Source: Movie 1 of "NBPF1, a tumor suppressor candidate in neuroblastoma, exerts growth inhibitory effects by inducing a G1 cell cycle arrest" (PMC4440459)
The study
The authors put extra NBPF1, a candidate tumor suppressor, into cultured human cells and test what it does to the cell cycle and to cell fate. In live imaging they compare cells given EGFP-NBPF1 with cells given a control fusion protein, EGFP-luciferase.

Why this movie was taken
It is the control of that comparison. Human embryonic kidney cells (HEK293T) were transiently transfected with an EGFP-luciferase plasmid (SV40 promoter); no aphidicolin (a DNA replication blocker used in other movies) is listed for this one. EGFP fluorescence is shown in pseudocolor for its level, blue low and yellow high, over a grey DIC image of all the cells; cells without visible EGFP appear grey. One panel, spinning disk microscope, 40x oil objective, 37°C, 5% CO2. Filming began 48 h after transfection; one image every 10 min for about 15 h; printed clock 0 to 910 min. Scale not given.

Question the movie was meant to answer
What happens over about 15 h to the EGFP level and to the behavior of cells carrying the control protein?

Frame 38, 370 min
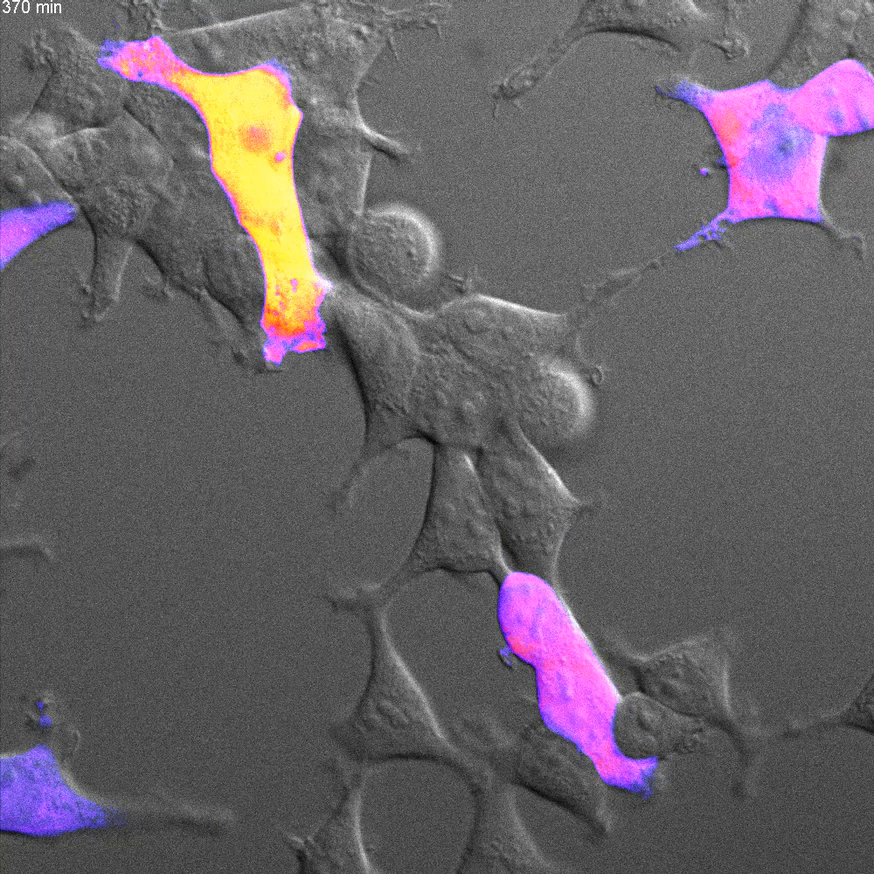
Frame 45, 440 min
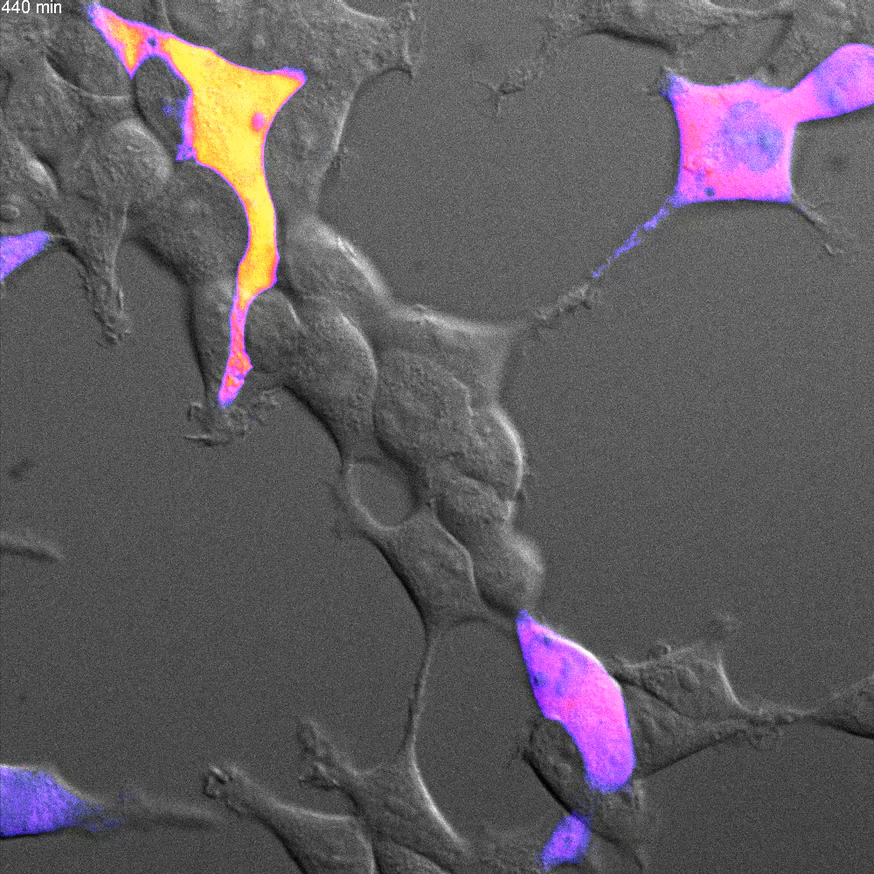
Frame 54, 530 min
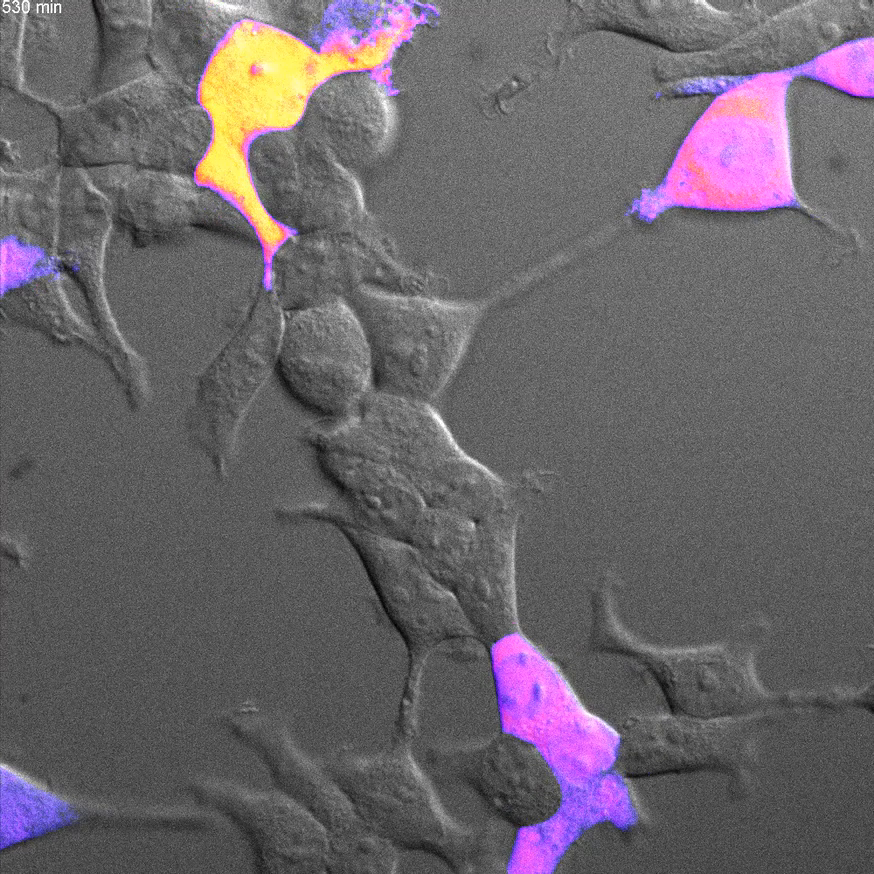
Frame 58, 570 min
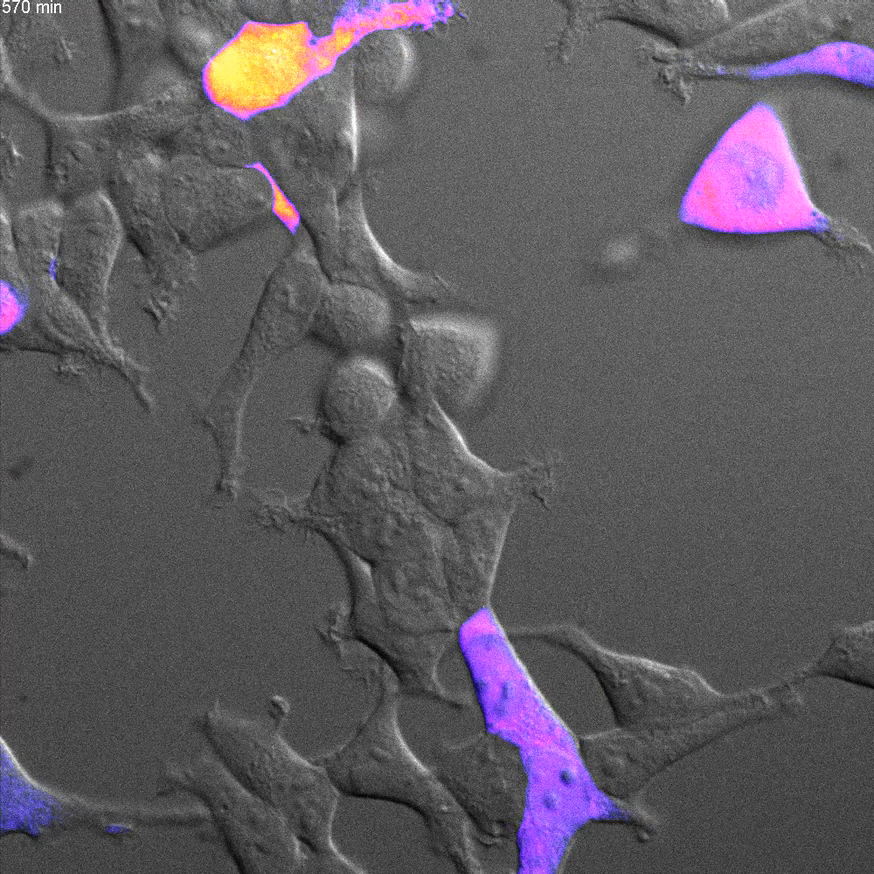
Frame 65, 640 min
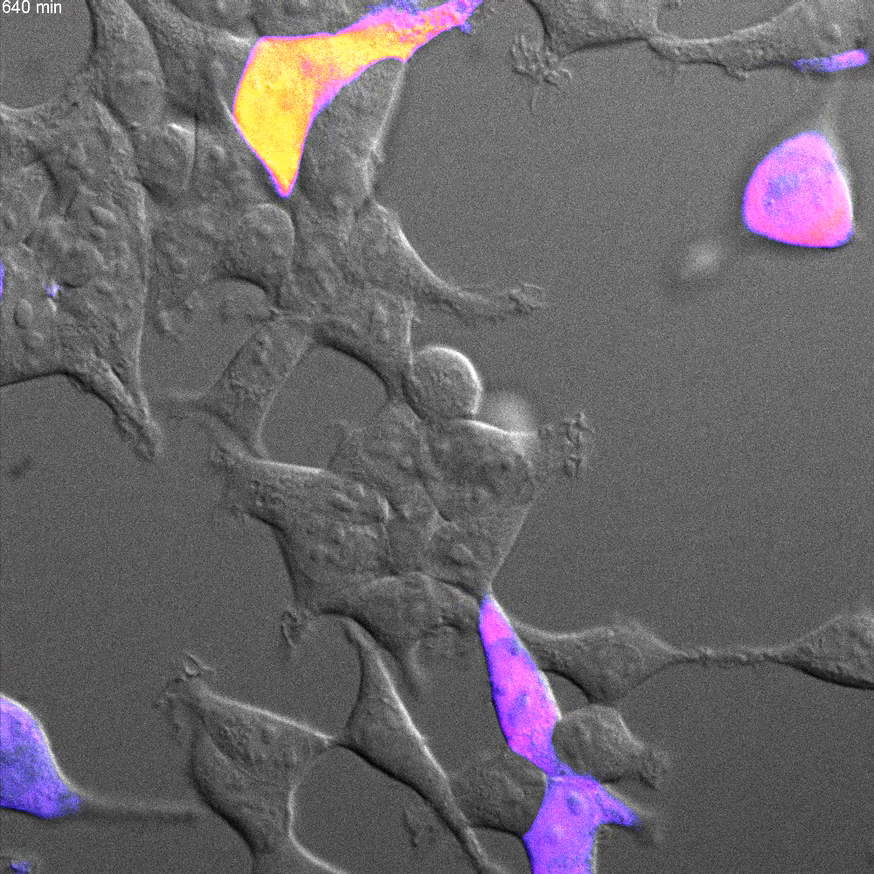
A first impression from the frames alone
A neighbour's mitosis appears to release a mechanical link, and the stellate interphase cell compacts and re-spreads in step. Frames: the stellate cell and an unlabelled island cell share a strand from about 340 min. The island cell rises off the substrate at 560-570 min, when the strand is lost, rounds at 580-600 and is two bodies by 620. Meanwhile the stellate cell loses its stretched corner, compacts by 640 min and keeps only a short out-of-focus extension. As the round body at the island end flattens at 660-670, a strand reappears along much the same line and the stellate cell elongates along it. Established: rounding cells weaken adhesions and later re-spread. Inference: mitotic rounding in one cell unloads a strand-linked interphase neighbour, and a daughter may re-inherit the link. This is a possible long-range mechanical effect of division that a simple motility reading misses. It rests on one event.

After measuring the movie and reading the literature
Neighbour's division as tether release is not shown
A thin strand joining two human cells fades from view while one of them rounds up and divides and is seen again at a daughter cell, but the other cell shrinks mostly at a different side, where it loses another attachment, so a mechanical release by the division is not shown.

Three tests the claim needs are missing: strand continuity in z, tension in the strand, and a measured partner response in more than one pair. The full sequence is seen in 1 pair in 1 of 4 movies.

The sequence itself is largely real. A stellate EGFP-luciferase cell and an unlabelled island cell share a two-part strand from about 340 min. The island cell lifts at 550-560 min, rounds, divides at 620-630 min, and a flat daughter body with the strand in focus is present at 670 min. Stellate area falls from about 15.5k to 10.7k px and recovers to 14.7k.

Whether the strand breaks is open. It left focus at 490-510 min, before rounding. During mitosis a blurred piece persists and points within about 10 degrees of the round cell in nine of ten frames, but its axis does not follow that cell frame by frame (r = -0.32) and matches the strand's direction before rounding. The gap shows a signal above its null in three of ten frames, only one clearly and on the line; the same measure sees the strand strongly at frames 52-55. I lean to continuity at about 55%. In one other tethered rounding the contact is plainly kept; in another it is unclear.

The compaction is mostly not a recoil along the strand. From frame 55 to 64 the top edge falls 77 px, the body front moves 4 px, and the centroid moves about 74 px across the strand and 1 px along it. Against this, starting at frame 54 the front retracts 30 px, and the thin corner trimmed by that mask retracts 84 px in x. So the strand-side corner does shorten, but the larger change coincides with release from the labelled upper neighbour. A comparable compaction at 700-900 min has no partner mitosis in the frames viewed, and no compaction is visible by eye in the 2 other tethered pairs. The cause of the compaction is inferred, not tested.

The re-extension is along the strand: front +82 px and centroid +53 px islandward at 650-700 min. A pull by the daughter and ordinary protrusion both fit.

The source paper does not mention strands in the passages read; Fig. 2A shows the compact and extended states. The nearest paper, PMC7614879, already has fibres surviving mitosis and guiding respreading; PMC10104879 has mitotic cells keeping adhesion to neighbours. What remains is one possible case with a cell at the far end. Movies 2, 3 and 4 give 0 of 3, as weak tests.

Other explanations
(a) Strand breaks at rounding and a new one forms along the same line at 660 min: about 35%. For: empty gap in 7 of 10 frames, piece shortening at 56-58. Against: the piece does not retract fully in about 100 min, and there is a gap signal on the line at frame 64.
(b) Mitotic rounding unloads the strand and this drives compaction (the reader's claim): about 15% as the main cause, independent of (a). For: onset coincides within 1-2 frames, and the strand-side corner does retract (tip 84 px in x, frames 54-64). Against: the body moves mainly across the strand, a second anchor is lost at the same time, and it compacts again without partner mitosis.
(c) The respreading daughter pulls the cell out at 660-700 min: about 40% as a contributor. For: timing and direction. Against: the cell's own protrusion fits equally; n=1, no force data.
(d) Focus artefact behind the area change: about 5-10%. DIC sharpness in another part of the field is steady or rising, which does not test this cell's own height; a cell rising in z would lose EGFP-section area. Single-frame jumps (frame 65) should not be read.

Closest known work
Nearest, PMC7614879 (opened in passages): mitotic cells stay attached by retraction fibres and daughters respread along them into the mother's footprint. Same: attachment kept and reused by a daughter. Differs: fibres go to the substrate. What is left as new: one possible case where the far end is another cell.
PMC10104879 (opened in passages): mitotic cells weaken matrix adhesion and strengthen adhesion to adjacent cells. Same: predicts that a cell-cell link can be kept. Differs: force spectroscopy, no long strands.
PMC4610218 (opened in passages): endothelial tip cells round up while filopodial dynamics are not markedly changed. Differs: in vivo, no partner response.
PMC10165398 (abstract only): partial loss of substrate adhesion makes interphase cells round. PMC7174938 (abstract only): nanotubes hover above the substrate. No paper found on an interphase partner released and re-tensioned along a strand by its neighbour's mitosis; ten searches do not exclude one.

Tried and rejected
Area time course as evidence of coupling: rejected, because the body change is dominated by the top edge and a compaction recurs without partner mitosis. The earlier dip to 13.0k at 490-510 min is not used as a strong argument: the cell's mask separates from its neighbour at frame 50. Watershed mask mis-segments at 24, 31 and 77. Stacking frames 57-62 for the strand: not detected. Residue axis as proof of continuity: weakened, it does not track the target (r = -0.32) and equals the pre-rounding strand direction. One script printed nothing and was redone as a check. Partner area in the two other tethered roundings was not measured.

